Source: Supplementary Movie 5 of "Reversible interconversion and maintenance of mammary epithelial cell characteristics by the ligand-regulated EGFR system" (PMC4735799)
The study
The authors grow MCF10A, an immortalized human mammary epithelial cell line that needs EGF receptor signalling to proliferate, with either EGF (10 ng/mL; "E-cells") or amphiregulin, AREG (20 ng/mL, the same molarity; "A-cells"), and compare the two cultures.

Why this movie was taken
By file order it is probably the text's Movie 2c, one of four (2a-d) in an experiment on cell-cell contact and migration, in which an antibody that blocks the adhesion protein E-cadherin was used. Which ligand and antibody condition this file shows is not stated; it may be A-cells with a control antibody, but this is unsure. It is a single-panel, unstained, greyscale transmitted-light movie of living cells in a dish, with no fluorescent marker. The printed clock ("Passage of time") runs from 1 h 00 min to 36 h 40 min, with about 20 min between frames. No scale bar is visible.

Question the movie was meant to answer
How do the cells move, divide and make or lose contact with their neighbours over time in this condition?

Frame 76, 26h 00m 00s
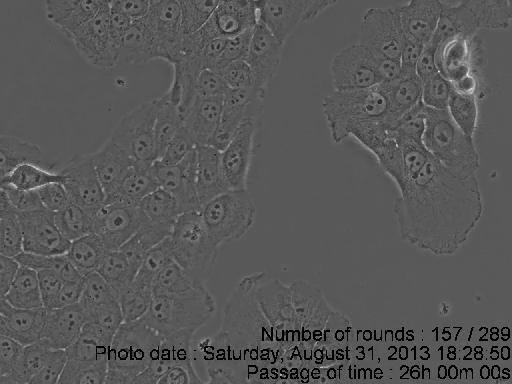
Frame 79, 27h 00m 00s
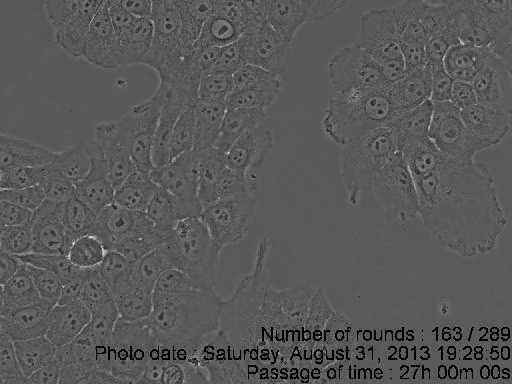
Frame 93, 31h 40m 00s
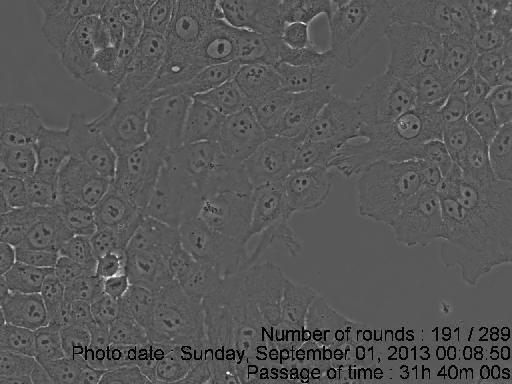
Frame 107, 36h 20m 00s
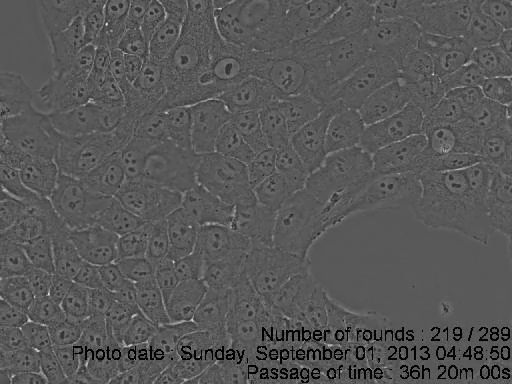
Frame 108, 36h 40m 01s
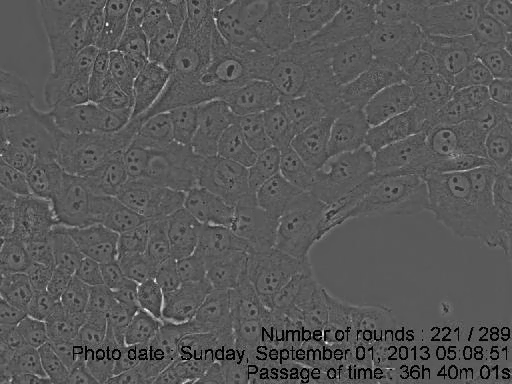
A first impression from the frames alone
One round, sharply rimmed body with a single dark bar persists for over 10 h without dividing. The notes do not mention this cell. From about 26 h (possibly 24 h 20) to the end, a pale, nearly circular body with a clear rim and one thick central dark bar is recognisable in every sampled frame and drifts slowly with the sheet. Neighbouring cells with chromosome bars round up and split within about an hour, so an ordinary metaphase is excluded. The likeliest reading is an oversized interphase nucleus whose nucleoli have fused into one bar, perhaps in a polyploid or cycle-arrested cell. A long mitotic arrest in a cell held flat by its neighbours, or a live cell held inside another, would look similar. The weak halo favours an interphase nucleus over a rounded mitotic cell.

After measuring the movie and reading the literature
Long-lived pale nucleus with one bar-shaped nucleolus
One cell in a dividing sheet keeps the same clear, normal-sized nucleus with a single bar-shaped body for at least 11 hours, and probably much longer, without dividing; it looks like an ordinary nucleus between divisions rather than a cell stuck in division.

What the claim needs but cannot be tested here comes first: there is no DNA, nucleolar, membrane or cell-cycle marker, so nucleolar identity, ploidy and arrest are inference. One test that could be run came out against a special state: of the four nearest nuclei, three also did not divide while in view, over 10 to 14 h, and two of those three have more than one nucleolus.

The observation itself holds, for one body in one movie. A tracker found a single bar in 34 of 34 frames from 75 to 108, about 11 h, without a jump. By eye the same rim and bar go back to frame 69, and fragments at the top image edge back to frame 33, about 11h40. The 25 h figure depends on those fragments being the same nucleus. A neighbour's division in frames 74-75 squeezed it but did not split it.

It is not a mitotic cell. Two neighbouring divisions finished in two or three frames; this body keeps its rim, does not round up, and its bar slowly enlarges and turns.

The first reader's main reading, an interphase nucleus with one nucleolus, is best. 'Oversized' is wrong: area ranks 8th and 7th of 16, so nothing visible supports polyploidy. 'Fused' was not seen, because the bar was single from the start. What stands out is the palest interior of 16 and the largest single nucleolar piece; total nucleolar area is barely above the next nucleus. One of the 15 others, N1, has a milder version.

One cell in Supplementary Movie 6 has the same pale nucleus with a bar that later looks round, without dividing between. That is 1 of 5 movies, the other four only sampled. Because that cell stands alone on the dish, crowding is not required.

A cell inside another, or a binucleate cell, is not fully excluded: no clear border is seen between the body and its neighbour N2 for several hours. Its nuclear size, the lack of inner cytoplasm, and N2 moving away speak against the first.

The paper uses these movies for contact and migration only. MCF10A cycles peak at 13 h with a long tail of slow-cycling cells, so the tracked 11 h is not unusual, and fewer, larger nucleoli are known from senescent cells. What remains is one unlabelled example of a known kind, so interest is low.

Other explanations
1. Long mitotic arrest (about 2%): against - rim throughout, no rounding, gradual bar growth; two neighbouring divisions finished in 2-3 frames. 2. Live cell held inside another (about 5%): for - sharp dark rim, palest of 16, and no clear border between it and N2 in about 84-98; against - nucleus-sized, no inner cytoplasm or vacuole halo, N2 moves away to about 60 px by 107. 3. Binucleate cell sharing cytoplasm with N2 (not excluded, about 10%, overlapping with the best explanation): no membrane marker; N2 comes into view beside the neighbour that divided at 74-75, so a daughter of it fits better. 4. Polyploid nucleus: area gives no support; DNA content not measured. 5. Different nuclei in turn: excluded for 75-108 by tracking, unlikely for 69-74 by eye, possible before 69 because of the image edge. 6. Display artefact: strong local contrast may sharpen the rim but does not make one moving object.

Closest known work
Nearest: PMC6433297 (opened): MCF10A intermitotic times peak at 13 h with a long right tail, and a slow-cycling p21-high subpopulation; same line, nucleolar form not covered in the passages read. PMC12748510 (opened): fewer, larger nucleoli in senescent cells, with nucleolar fusion in phase contrast of live etoposide-treated HCT116; same look, other cell type, induced. PMC5505699 (opened): mitosis-driven cell-in-cell in adherent 16HBE cells; the rival. PMC6879204 (opening of abstract only): nucleolar coalescence in living human cells. Left as new: only one unlabelled example in this line.

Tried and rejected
Automatic radial outlines of 32-36 nuclei: about a third failed, hand ellipses used instead. Tracker before frame 75 failed at the image edge and was replaced by viewing. Single nucleolus as a sign of non-division: tested on 4 neighbours and not supported. A pale nucleus in the right island beside a dying cell's remains: two nucleoli, so not a second case; it too showed no division in the sampled frames 66-108. Searches for single nucleoli as a marker in MCF10A found none. Population division times here were not measured.

